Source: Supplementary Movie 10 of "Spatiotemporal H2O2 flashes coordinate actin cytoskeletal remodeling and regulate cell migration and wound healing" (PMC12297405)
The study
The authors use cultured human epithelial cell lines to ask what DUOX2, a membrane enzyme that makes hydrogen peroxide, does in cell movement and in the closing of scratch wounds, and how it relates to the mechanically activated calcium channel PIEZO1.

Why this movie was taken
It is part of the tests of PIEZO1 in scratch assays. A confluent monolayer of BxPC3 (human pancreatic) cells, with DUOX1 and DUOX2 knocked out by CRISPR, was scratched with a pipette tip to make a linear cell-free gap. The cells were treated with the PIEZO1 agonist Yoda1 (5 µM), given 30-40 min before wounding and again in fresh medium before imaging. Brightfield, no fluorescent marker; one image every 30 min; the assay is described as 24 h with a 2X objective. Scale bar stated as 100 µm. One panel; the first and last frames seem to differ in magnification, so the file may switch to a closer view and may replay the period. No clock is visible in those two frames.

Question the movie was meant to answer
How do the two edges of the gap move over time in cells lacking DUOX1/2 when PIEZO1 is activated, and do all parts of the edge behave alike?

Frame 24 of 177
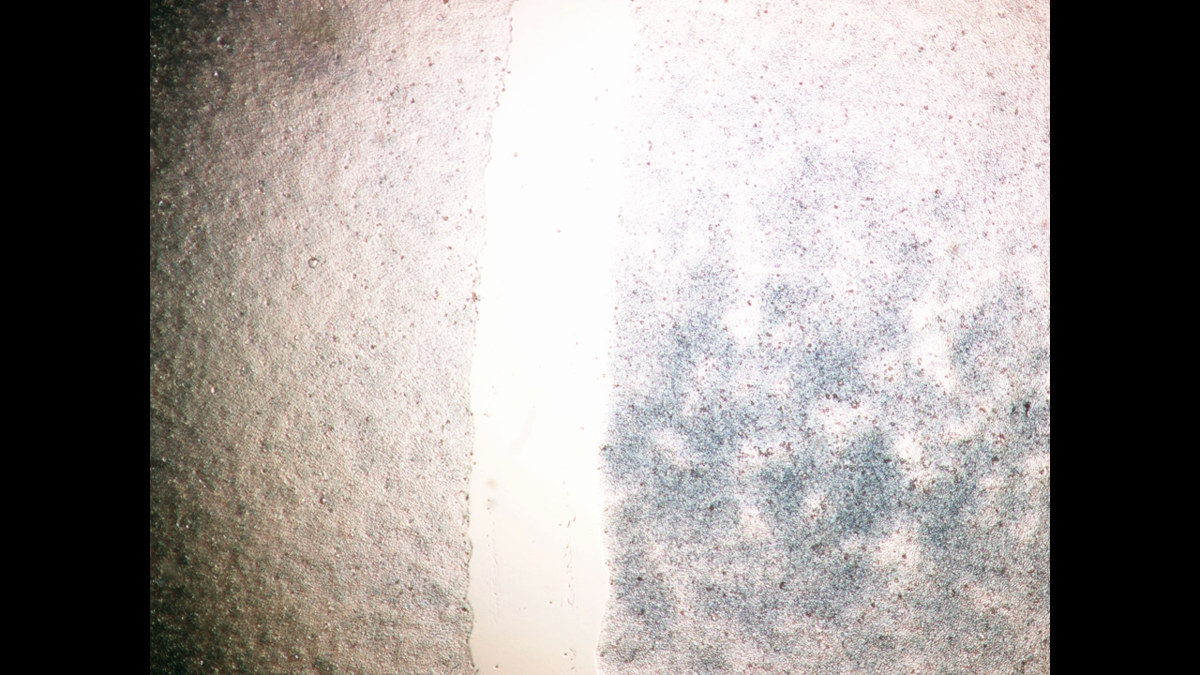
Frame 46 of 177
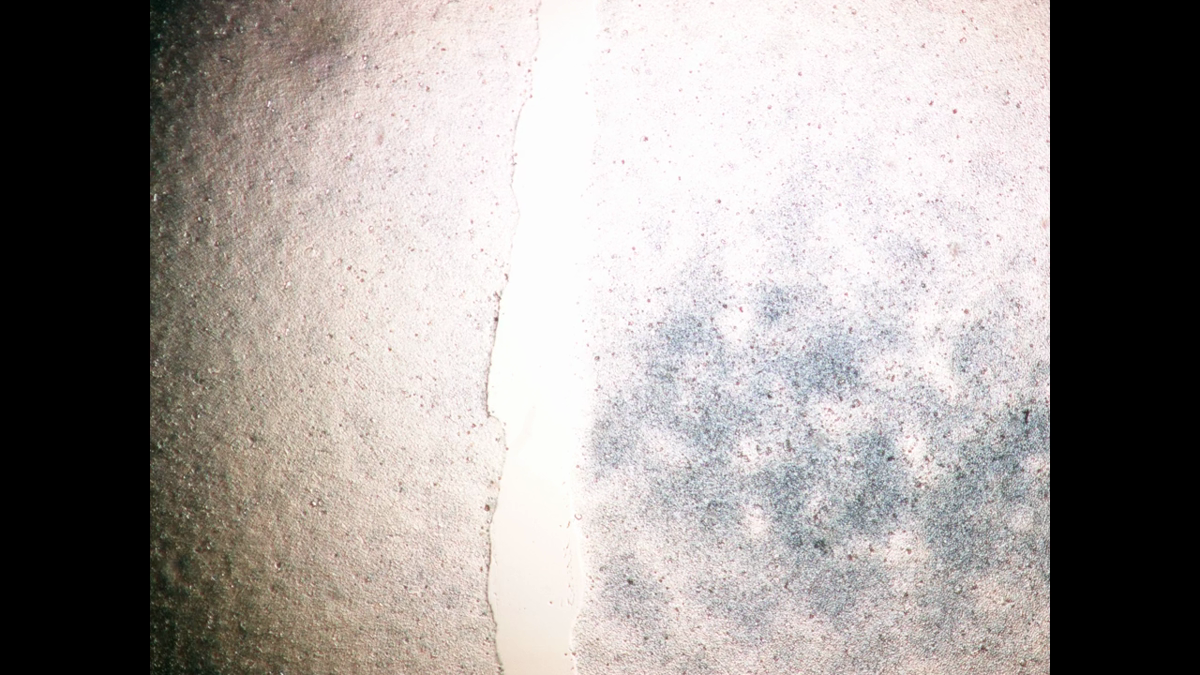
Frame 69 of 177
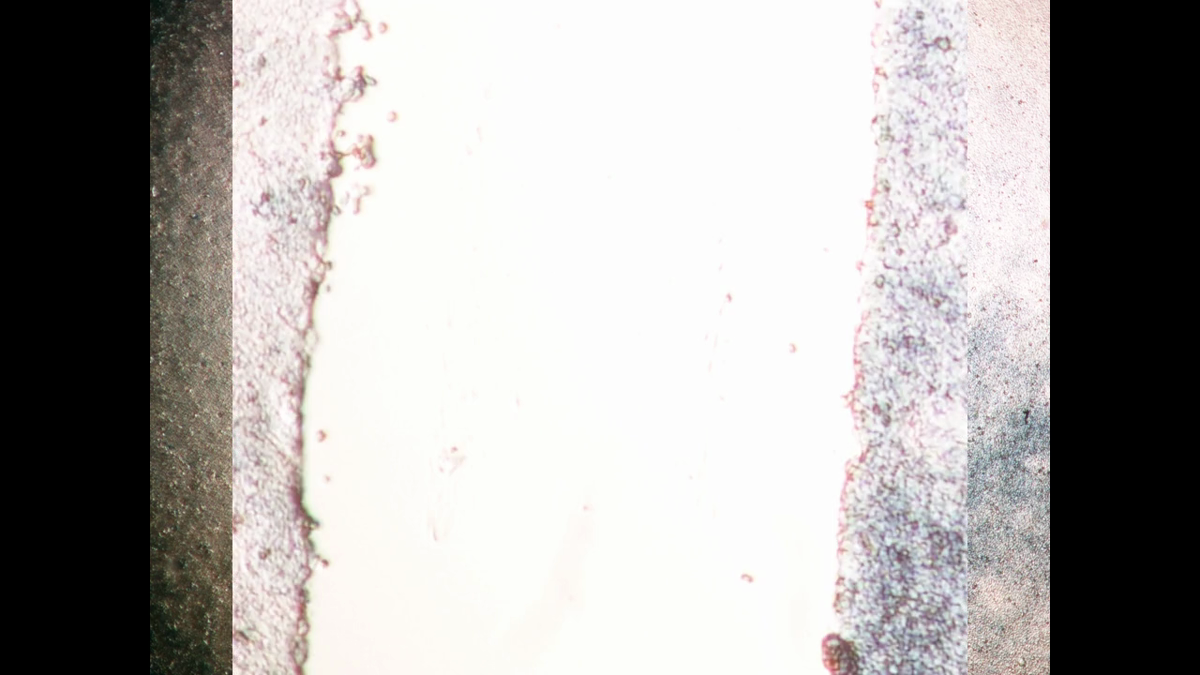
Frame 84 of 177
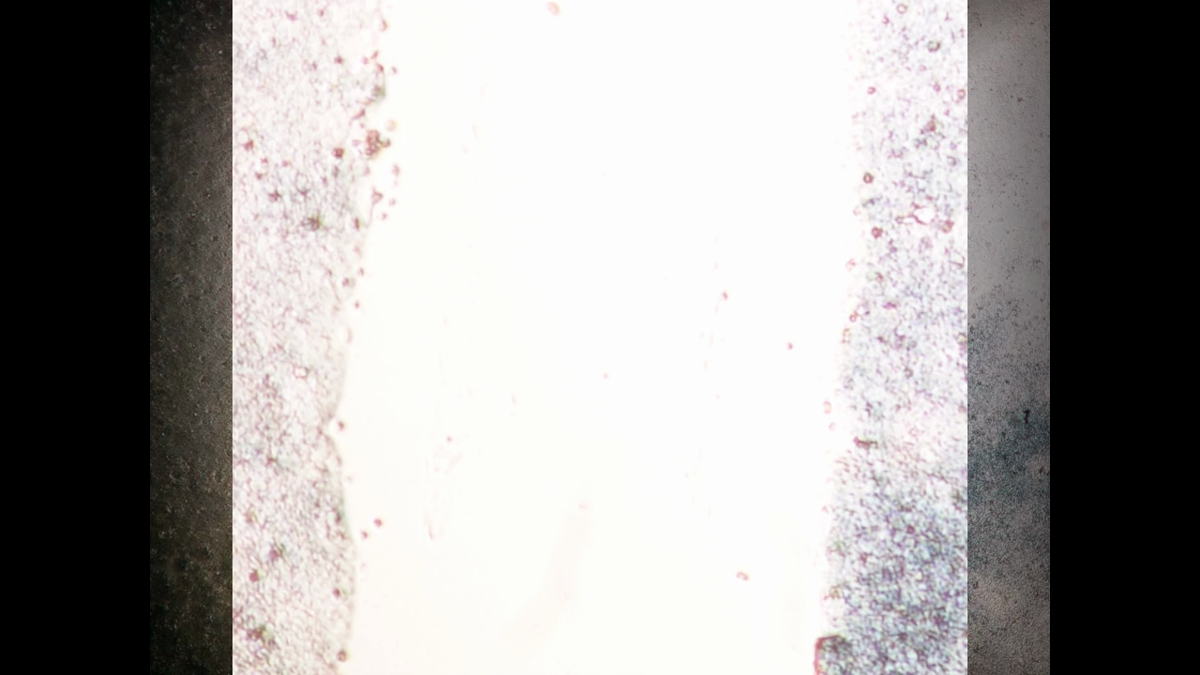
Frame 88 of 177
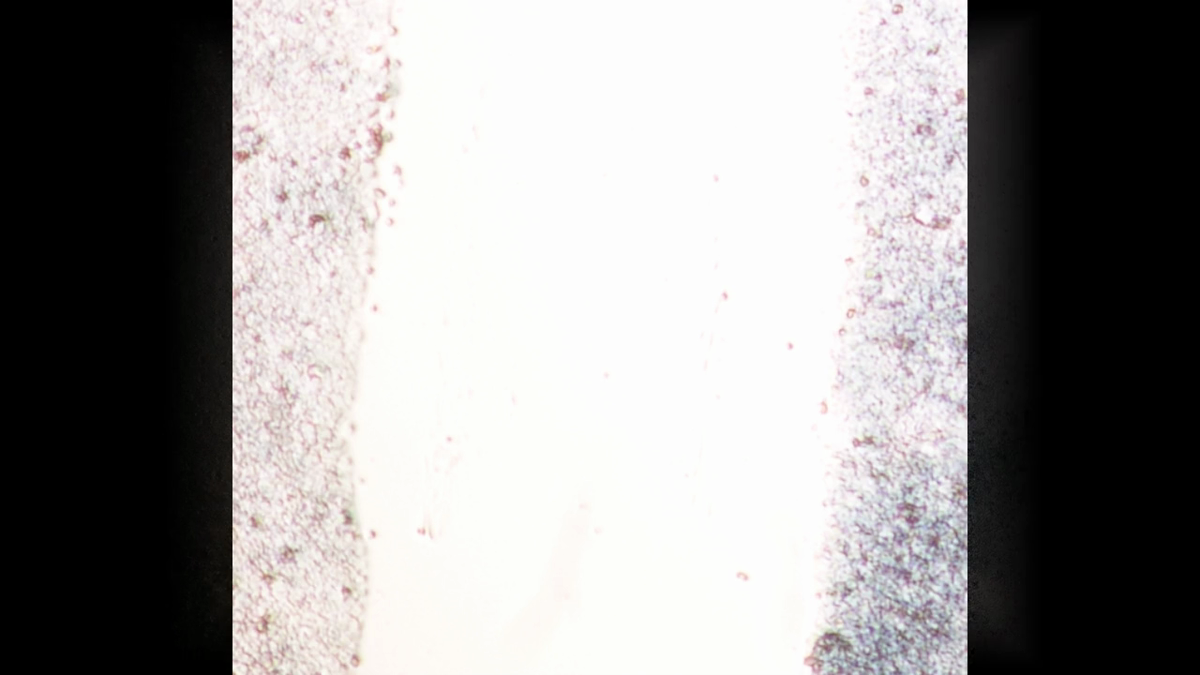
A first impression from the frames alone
Deep cells flow away from the gap while the edges advance, so the sheet stretches in two directions. Seen and recorded in the notes: interior cells move away from the gap during the fastest edge advance, while cells near the margin move inward, and the flow peaks about when the left margin stalls. Inference: this may be a contraction-driven retraction of the sheet body that edge crawling prevents from reaching the margin. Edge-position measurements alone would miss it.

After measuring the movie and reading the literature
Deep cells drift backwards while the wound closes
In one scratch-wound movie of cells lacking DUOX1/2 and given the PIEZO1 activator Yoda1, cells at the gap edge moved in to close it while deeper cells in the lower two-thirds of the left sheet slid the other way for several hours; the cause is untested.

What cannot be tested comes first. There is one field of DUOX1/2-knockout cells with Yoda1, no vehicle partner and no force measurement. The one mechanical check possible here, whether the deep left tissue converges, came out against contraction: it spreads by 0.6-0.9% per image.

When a confluent BxPC3 sheet is scratched, cells with DUOX first pull back, then close. Cells without DUOX1/2 close at once. With Yoda1 the authors saw places where the margin stopped and called this an aborted retraction. They followed edges only.

Behind the edge, part of the sheet goes the other way. In the middle and lower left, 24 of 24 deep windows moved away from the gap (median 12.6 px) while the margin moved in. The effect is not sheet-wide: 0 of 15 upper left windows and 22 of 52 right windows did so. Deep left speed reaches 1.5 px per image at frames 36-41, and tissue between the two zones lengthens by about 21%. Marks on bare plastic rule out drift and zoom, and kymographs show the two directions without velocimetry. Comparing the two sheets, which cancels drift, gives a lower-field separation of +16 px here, -10 px in untreated knockout cells and +165 px in WT.

WT retraction involves nearly the whole sheet, 76 of 77 deep windows; untreated knockout cells show 1 of 77. The treated knockout field has the WT direction at about a quarter of its left-sheet speed, a few hours later, and only inside the sheet. My best reading, at about 45%, is that part of the sheet body attempts the retraction that the margin does not make.

The evidence against is real. The tissue in view spreads, the pattern is lopsided and partly rotating, and deep flow does not predict where the edge stalls: a forward lobe lies in front of the same flow. The flow peaks after the margin's fastest advance and before the notch stops. A pull from outside the field (30%) or a chance swirl (22%) remain possible, and one untreated field cannot exclude them.

Fig. 7g, Fig. 7f, Fig. 6, Supplementary Fig. 6 and the reviewer plot show edge speed, width or area, not interior flow. The nearest paper opened, PMC11023636, finds that Yoda1 reduces flow toward the wound in keratinocytes; I found no organised deep flow opposed to an advancing edge in the passages read. The observation stands for one field. Contractility, and the roles of Yoda1 and DUOX, are untested.

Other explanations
1. Pull from outside the field (well wall, another free border, a condensing patch), unrelated to wound or Yoda1, about 30%. For: mostly translation and rotation with positive divergence; left-right asymmetry. Against: quiet for the first about 3 h, then rises and falls with edge movement. Untested: no view of the whole well.

2. Ordinary large-scale swirl, about 22%. For: upper left flows inward and upward; curl; occasional negative bulk velocities in another line. Against: untreated KO has 1 of 77 deep windows away, but that is one field and its own flow reaches about 1 px per image inward.

3. Drift, magnification or focus artefact, 2% or less. The drift-free separation keeps the effect; marks at y about 170, 565 and 655 agree to about 0.15 px at frames 24-34; kymographs show it without PIV; the same PIV finds the visible WT retraction.

4. Recoil from scratching, about 1%: it starts hours later.

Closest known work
Nearest: PMC11023636 (opened by keyword, figures not seen). PIV of wounded keratinocyte sheets; Yoda1 and PIEZO1 gain of function reduce flow toward the wound and coordination. Same agonist, assay and method. Differs: loss of directionality, and the model confines retraction to the wound edge. Left as new: organised deep flow away from the gap under an advancing edge, in one field.

PMC12297405 (source, opened): same movie; edge arrest read as aborted retraction.

PMC8577841 (opened by keyword): PIEZO1 enrichment and Yoda1 increase wound-edge retraction. Differs: edge scale.

PMC5990758 (opened by keyword): backward-travelling velocity waves, with far-bulk velocity occasionally negative. Differs: mean motion is forward.

PMC13404738 (opened by keyword): tissue-wide extension-contraction in gap closure. Differs: flow toward the gap centre.

PMC13290391 (opened by keyword): edge traction competes with bulk stress under HB-EGF. Differs: faster migration, no rearward flow in passages read.

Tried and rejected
Stage drift: rejected by marks and the drift-free separation. Magnification: rejected. PIV artefact: kymographs agree. Sheet-wide rearward flow: rejected, 0 of 15 upper left and 22 of 52 right windows. Local contraction of deep left: not supported. Stretch as the special feature: rejected, untreated KO margin diverges up to 4% per image. My earlier statement that untreated KO deep tissue is still within 0.5 px was too strong: the two sides together approach by up to 1.1 px per image, inward. Marks overrun after about frame 40 give no drift. Edge tracking is unusable at y 590 and partly at y 180 and early y 500. Gap debris in untreated KO correlates poorly.

